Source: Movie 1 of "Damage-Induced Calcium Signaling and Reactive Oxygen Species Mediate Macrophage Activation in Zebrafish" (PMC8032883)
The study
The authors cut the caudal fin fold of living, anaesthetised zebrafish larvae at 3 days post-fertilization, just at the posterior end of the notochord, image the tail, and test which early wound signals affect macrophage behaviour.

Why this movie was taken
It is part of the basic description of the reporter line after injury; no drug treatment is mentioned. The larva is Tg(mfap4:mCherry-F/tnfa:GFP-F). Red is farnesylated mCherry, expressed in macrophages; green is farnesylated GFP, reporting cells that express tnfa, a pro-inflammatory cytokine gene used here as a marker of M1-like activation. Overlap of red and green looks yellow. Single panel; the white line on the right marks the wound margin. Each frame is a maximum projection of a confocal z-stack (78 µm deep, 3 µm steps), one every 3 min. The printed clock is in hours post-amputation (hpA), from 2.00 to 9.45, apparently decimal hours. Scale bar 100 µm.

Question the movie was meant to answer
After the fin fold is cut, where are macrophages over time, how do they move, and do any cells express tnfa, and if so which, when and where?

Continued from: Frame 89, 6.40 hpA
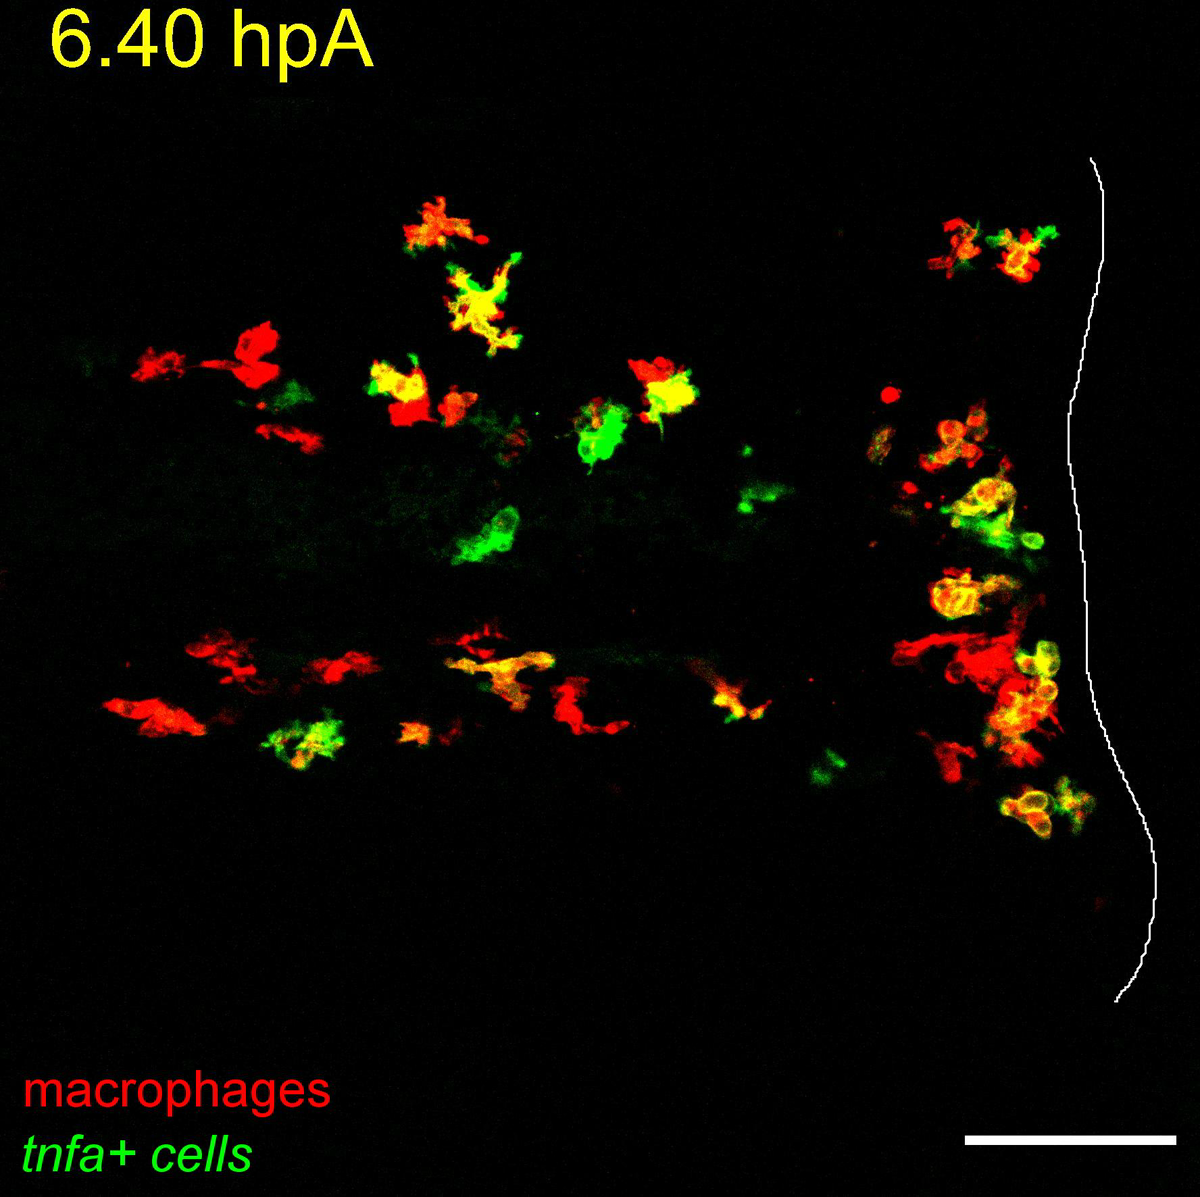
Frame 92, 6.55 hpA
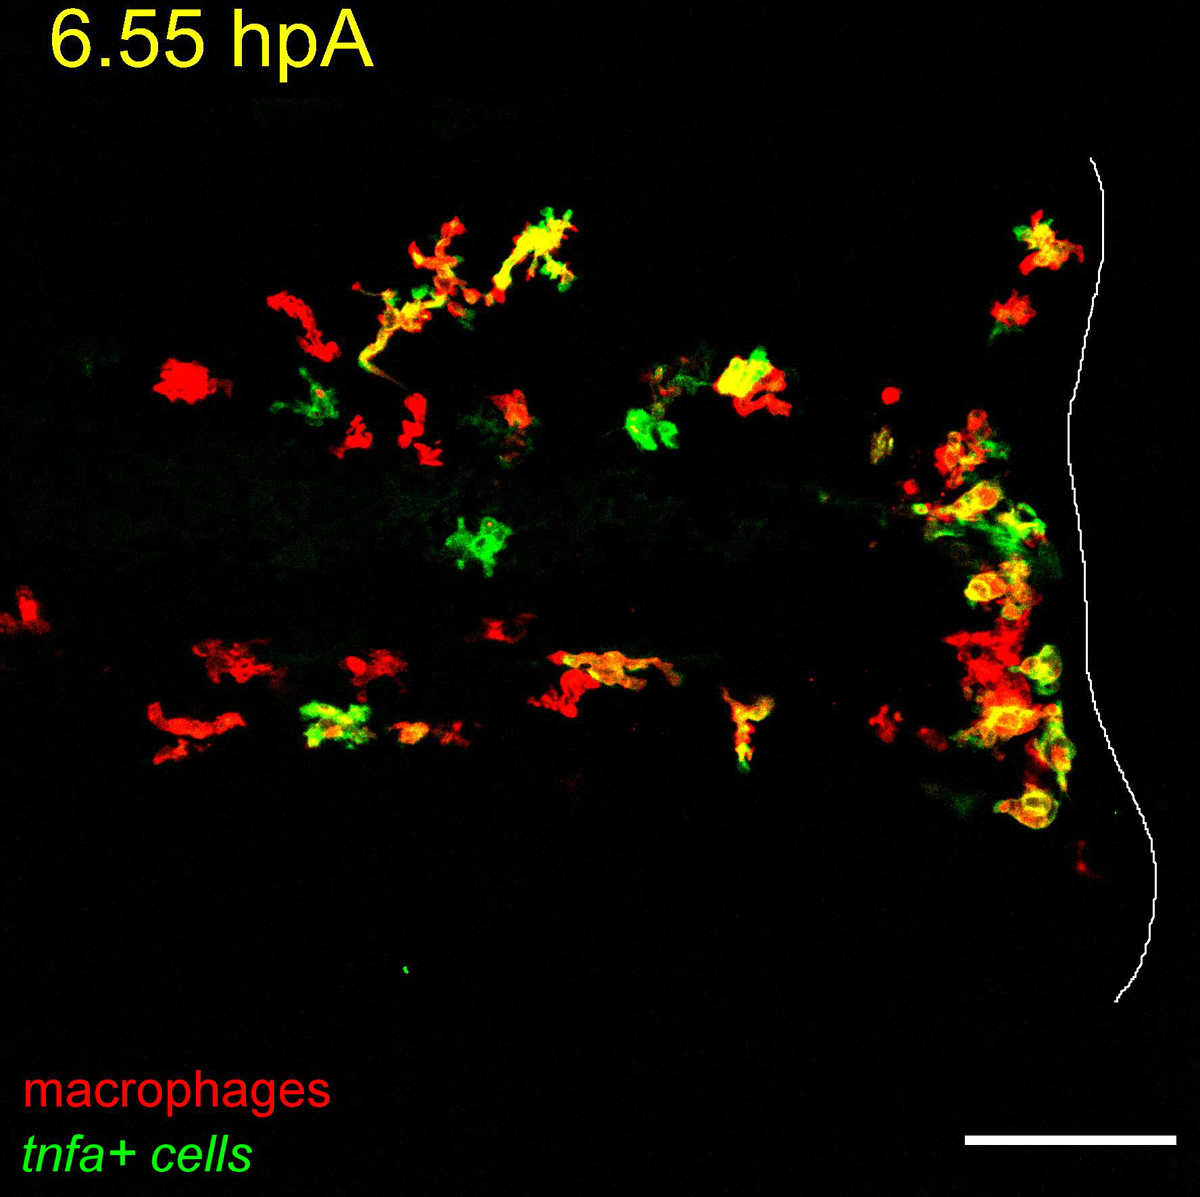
Tnfa-expressing macrophages far from the cut are now among the fastest movers, but only some head for it. One beside the ventral edge of the body axis crawls about 50 µm posteriorly in 9 min, roughly 5 µm/min, and comes up against a macrophage without clear GFP-F that barely advances. Dorsally, a double-positive macrophage and an mCherry-only partner travel about 40 µm together, leaving the GFP-F-rich cell behind. Two other double-positive cells instead crawl deeper into the dorsal fin fold, one stretching a thin tail and touching a neighbour. Local cues or contacts probably compete with the wound signal.

The GFP-F-rich cell on the axis only reshapes. Two fainter GFP-F cells without clear mCherry move posteriorly, then dim, perhaps by thinning or leaving the imaged depth; they could be neutrophils or low-mfap4 macrophages.

At the wound, macrophages pull into a tighter band as a long ventral process disappears. Dorsally, one moves about 40 µm along the edge, so retained cells still redistribute.

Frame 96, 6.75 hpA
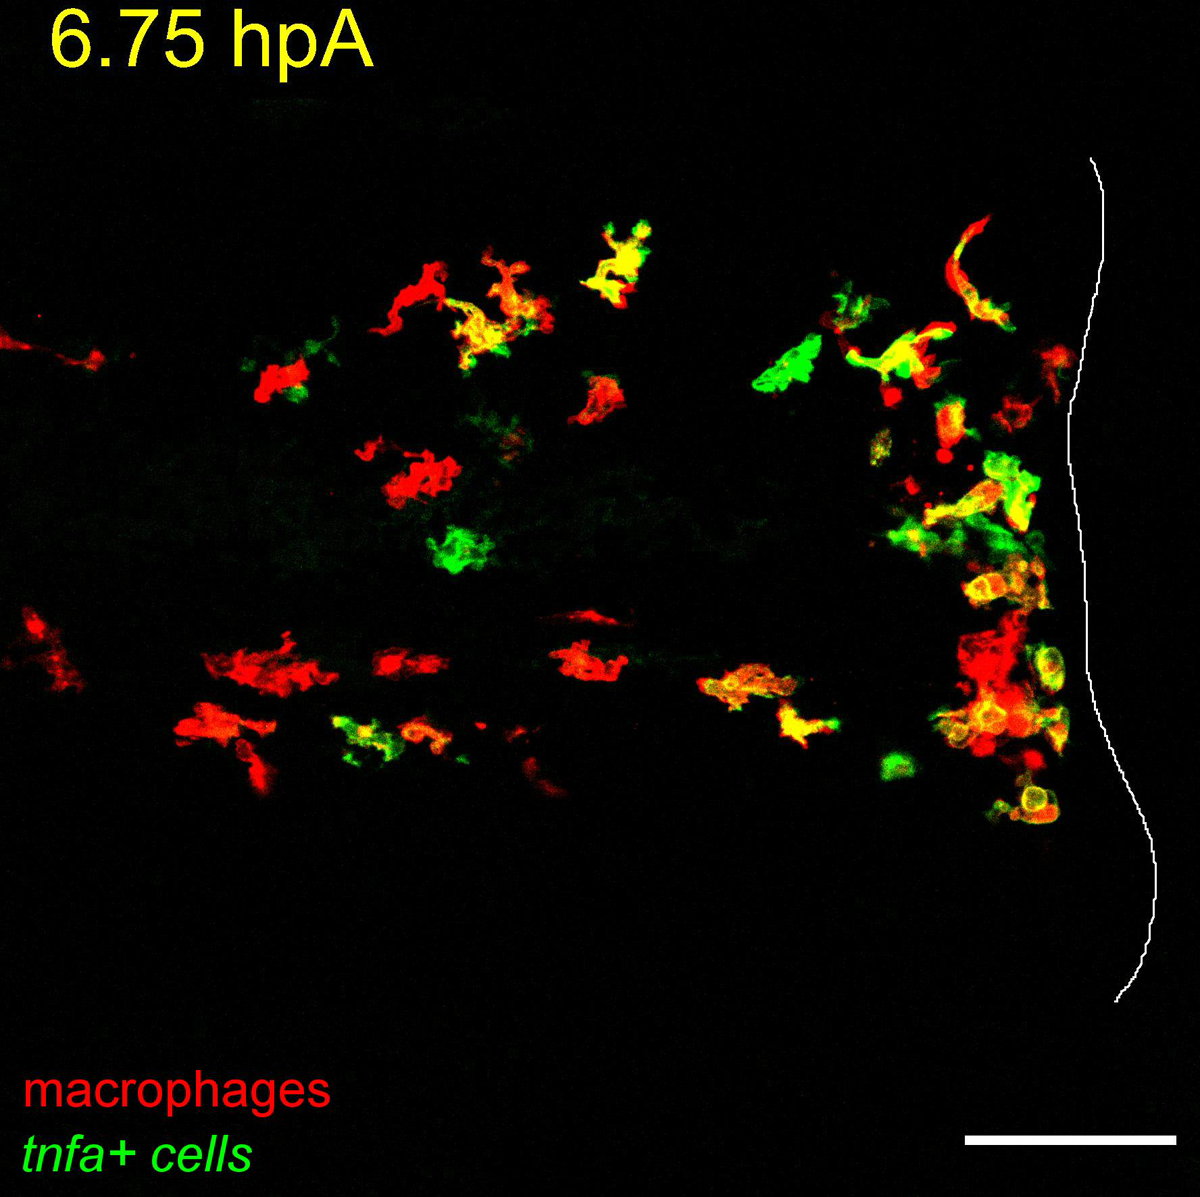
Recruitment along the dorsal side now runs as a loose stream of cells with different reporter states. The double-positive macrophage with its mCherry-rich partner, the GFP-F-rich cell and a faint GFP-F cell each cover about 70–85 µm posteriorly in 12 min (roughly 6–7 µm/min). The GFP-F-rich cell is therefore not left behind, as the last note suggested; similar speeds suggest a shared guidance signal that does not require tnfa activation.

Ventrally, the double-positive macrophage crawls another 60 µm, stretches thin and meets a second one, while its mCherry-only neighbour stays. An mCherry-only macrophage joins the band, as does a mainly GFP-F cell emerging along the axis.

Retention is reversible: a double-positive macrophage near the dorsal edge apparently stretches to about 100 µm toward the arriving stream, then shortens some 30 µm farther from the cut. Two overlapping cells could mimic that stretch. Another GFP-F cell without clear mCherry brightens ventrally, forward of the band, and may be leaving or entering the imaged depth.

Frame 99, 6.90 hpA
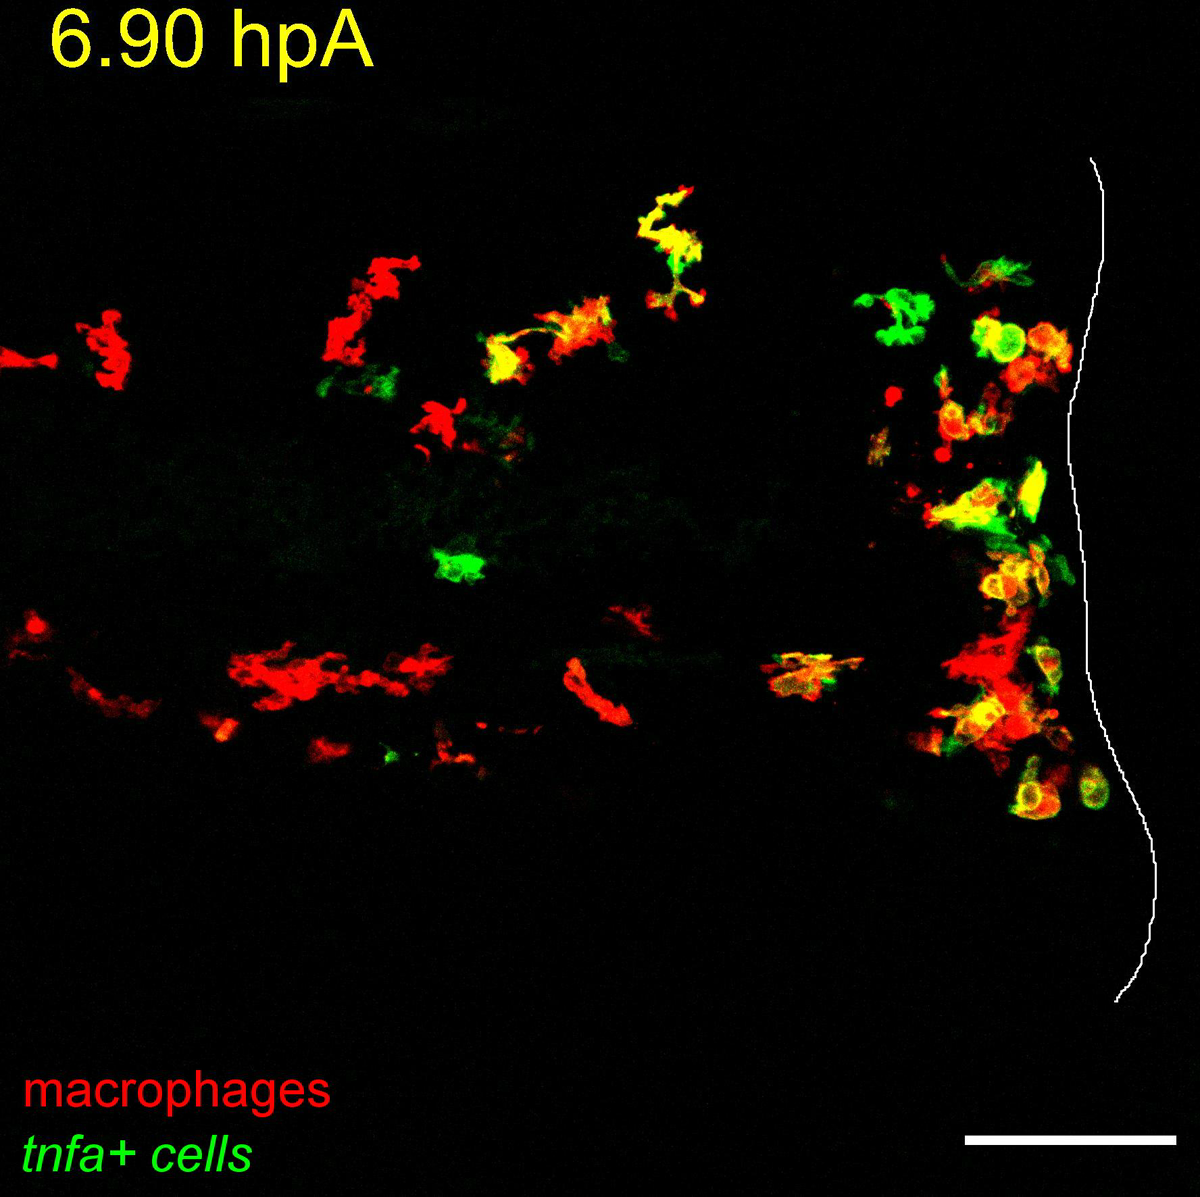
The dorsal stream reaches the wound cluster. Its leading double-positive macrophage advances about 45 µm in 9 min, then rounds up roughly 35 µm from the margin, a switch from migration to settling. The GFP-F-rich and faint GFP-F cells keep pace (about 6–7 µm/min); the former briefly becomes two lobes on a thin bridge, then regathers, as squeezing through tissue would produce.

The stretched macrophage apparently retracts back among the edge cells, so its departure was only an excursion. A GFP-F-bright cell in the band also rounds and apparently elongates again beside the cut, so rounding need not mean death.

Farther forward, an mCherry-only macrophage turns back to join the double-positive pair, which stays linked by a thin process: contact can override posterior movement.

Ventrally, one double-positive macrophage apparently reaches the band with weaker GFP-F. Several ventral cells dim or shrink together, so loss from the imaged depth is likelier than tnfa shutdown or death.

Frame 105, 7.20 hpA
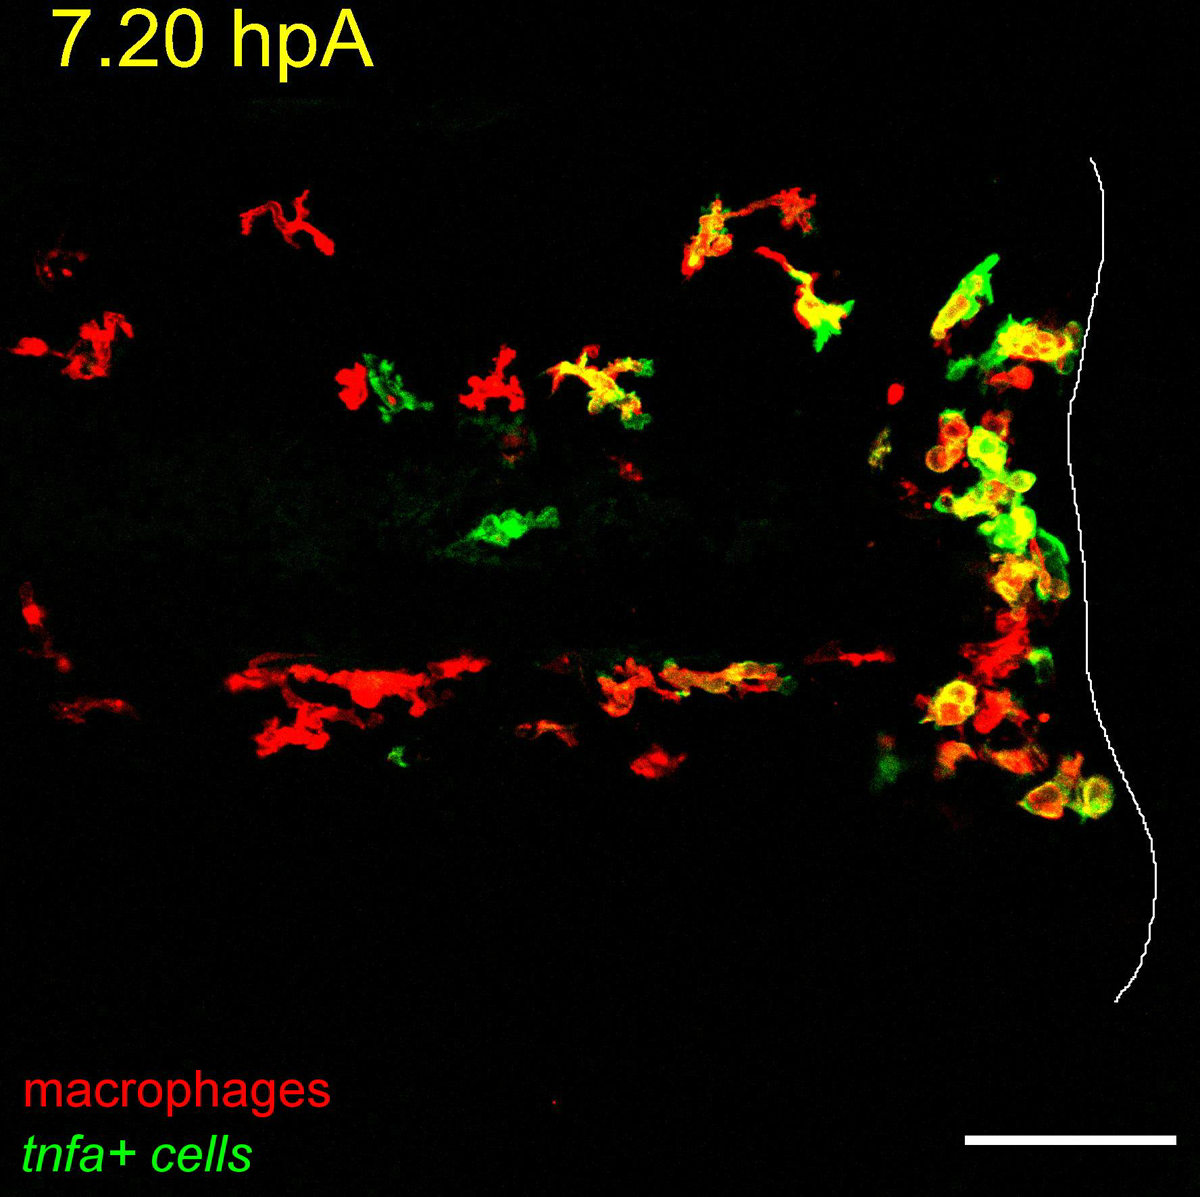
At the wound, dorsal recruitment turns into a reshuffling of resident macrophages, while contacts can still draw activated cells away from the cut. The GFP-F-rich cell sends a process into the edge cluster and pulls in within about 6 min. Neighbours then rearrange into a spindle and a compact mass, so calling the earlier rounding "settling" was premature. Closer to the axis, a hollow double-positive macrophage reaches a small, long-stationary mCherry body at 7.15 hpA and by 7.20 its ring lies around or over it. This is what wrapping a particle would look like, but two objects overlapping in depth could look the same, and uptake is not resolved.

The double-positive cell that had gone deep into the dorsal fin fold turns toward the cut, covering about 70 µm, mostly in the last 12 min, with a thin mCherry-rich tail. Behind it the linked pair breaks: one partner moves dorsally and posteriorly, the other follows later.

Ventrally, a double-positive macrophage instead backs about 40 µm from the wound and meets a macrophage without clear GFP-F. Activation thus does not fix direction.

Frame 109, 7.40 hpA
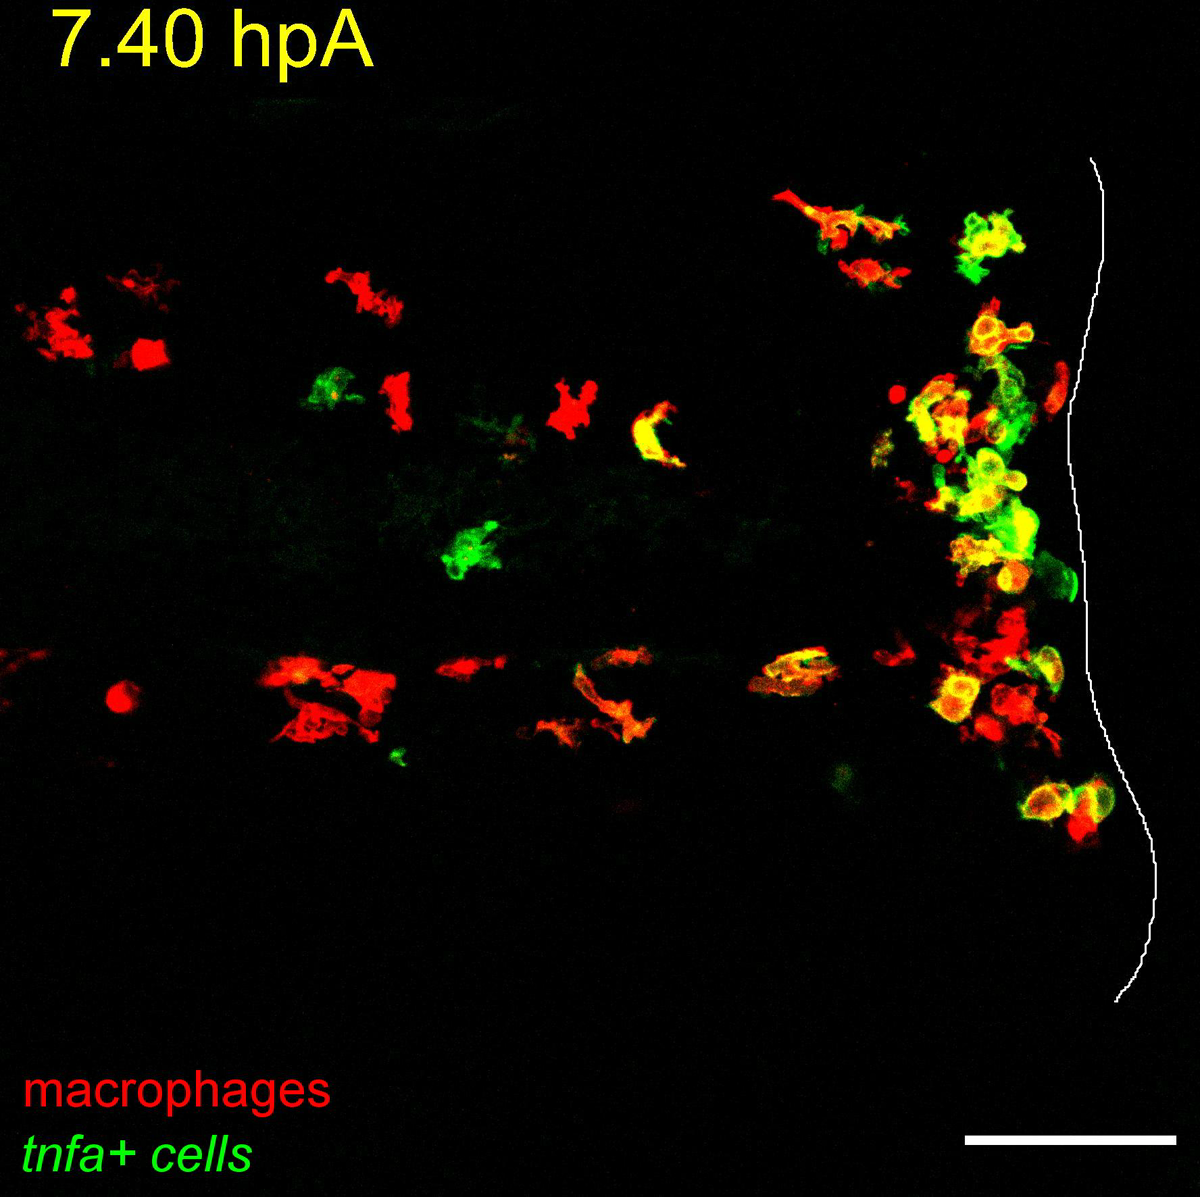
The wound cluster gains another tnfa-expressing macrophage. The double-positive cell from deep in the dorsal fin fold crawls about 80 µm in 12 min, then wraps around or overlaps hollow macrophages. On the way it brushes a small mCherry body that remains after contact. The body ringed by a hollow macrophage at 7.20 hpA likewise shows through the ring at 7.25–7.30 and is exposed again in the same place, similar in size, by 7.40. The cell therefore lay over it, or held it without taking it away. Behind the new arrival, two more macrophages travel posteriorly, about 70 and 50 µm, so dorsal recruitment continues.

Residents keep rearranging: a GFP-F-bright cell shifts dorsally along the edge and ruffles, while an mCherry-rich macrophage appears almost at the cut.

Ventrally, the double-positive macrophage that had backed away breaks contact and advances about 30 µm toward the wound, so that retreat was temporary. Farther forward, a GFP-F-rich cell moves anteriorly while its mCherry-only partner passes it posteriorly. Direction again differs between neighbours and does not follow tnfa expression, probably reflecting local cues.

